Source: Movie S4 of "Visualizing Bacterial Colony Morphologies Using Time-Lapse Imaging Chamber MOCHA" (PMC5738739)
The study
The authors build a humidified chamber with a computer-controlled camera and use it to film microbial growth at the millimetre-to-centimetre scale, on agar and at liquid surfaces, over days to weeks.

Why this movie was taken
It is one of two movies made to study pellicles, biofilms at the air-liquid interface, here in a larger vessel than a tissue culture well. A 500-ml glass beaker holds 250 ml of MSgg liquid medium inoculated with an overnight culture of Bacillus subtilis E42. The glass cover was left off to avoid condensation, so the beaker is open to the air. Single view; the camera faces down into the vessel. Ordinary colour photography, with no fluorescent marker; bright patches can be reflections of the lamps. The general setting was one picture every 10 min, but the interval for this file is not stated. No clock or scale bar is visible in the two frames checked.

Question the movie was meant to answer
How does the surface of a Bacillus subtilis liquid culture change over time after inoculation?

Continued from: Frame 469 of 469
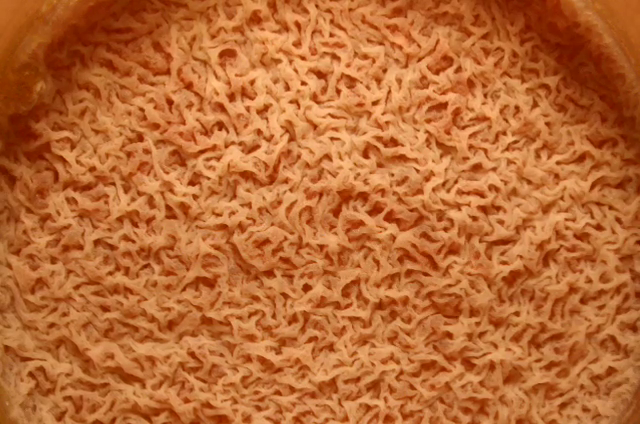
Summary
*Bacillus subtilis* grows in still liquid and, in other studies, swims toward oxygen at the surface, where some cells make exopolysaccharide, TasA fibres and the BslA coat, joining cells into a floating pellicle. Times assume 10 min per frame and are approximate, since the first frames were probably seconds apart.

The culture stayed clear for about 12 h, then clouded within about 2 h as suspended cells multiplied; clouding slowed sharply near 13.5 h. The surface still flowed at 18 h, when a gnat swung freely, but locked at about 19-20 h, when gnat, flecks and a lacy patch stopped rearranging together; a weak film had probably connected. This layer then stretched outward from the middle, faster with time. Between about 44 and 47 h a paler, smoother layer with a scalloped front replaced the flecked film out to the glass. Ridges appeared across this layer within about an hour near 50 h and joined into a network by 57 h, as expected when a growing sheet is confined by glass. Until about 67 h the folds rose while the network spread outward; then both slowed until the end, near 78 h.

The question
The movie answers this largely. It clearly shows the visible sequence: bare liquid (frame 1), clouded culture with a fluid surface (82-112), surface locking (113-118), outward stretching (155-264), replacement by a paler layer (262-283), widespread buckling (295-345), and deepening, slowly spreading folds (345-469). The wrinkled pellicle is unmistakable.

The first connected film is inferred from drifting flecks and insects that stop together, not seen directly. The movie cannot show matrix genes, oxygen, motility or cell death. The timing is uncertain because the interval is unstated, although wrinkling near 50 h matches 49 ± 12 h for strain NCIB 3610 in MSgg at 23 °C [PMC6499031]. The companion well movie also ends in a whole-surface wrinkled film, but one open beaker with insects and possible contaminants gives little measure of reproducibility.

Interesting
1. Surface material moved from centre to wall for a day before the sheet buckled, ending when a paler layer swept out the older one (155-283). Surfactin-driven spreading, in-plane growth or convection could drive it. The movement is certain, the cause is not. Compare a surfactin-deficient *srfAA* mutant with wild type, tracking floating beads at controlled temperature.

2. Ridges arose within about an hour, in many orientations and with nearly constant spacing (295-345), suggesting growth stress throughout the sheet; yet folds later kept spreading toward the glass, so confinement is incomplete. I am fairly confident in the pattern, less in the mechanism. Cut young films free of the glass, image dead-cell dyes before buckling, and compare *eps* and *tasA* mutants.

3. Valleys, but not ridges, reddened late (345-469). This could be iron-bound pulcherrimin, perhaps limiting available iron in the old film. My confidence is low, because deeper, shadowed valleys would also look redder. Use a colour standard, vary iron, and test *yvmC* or *cypX* mutants with pigment extraction.

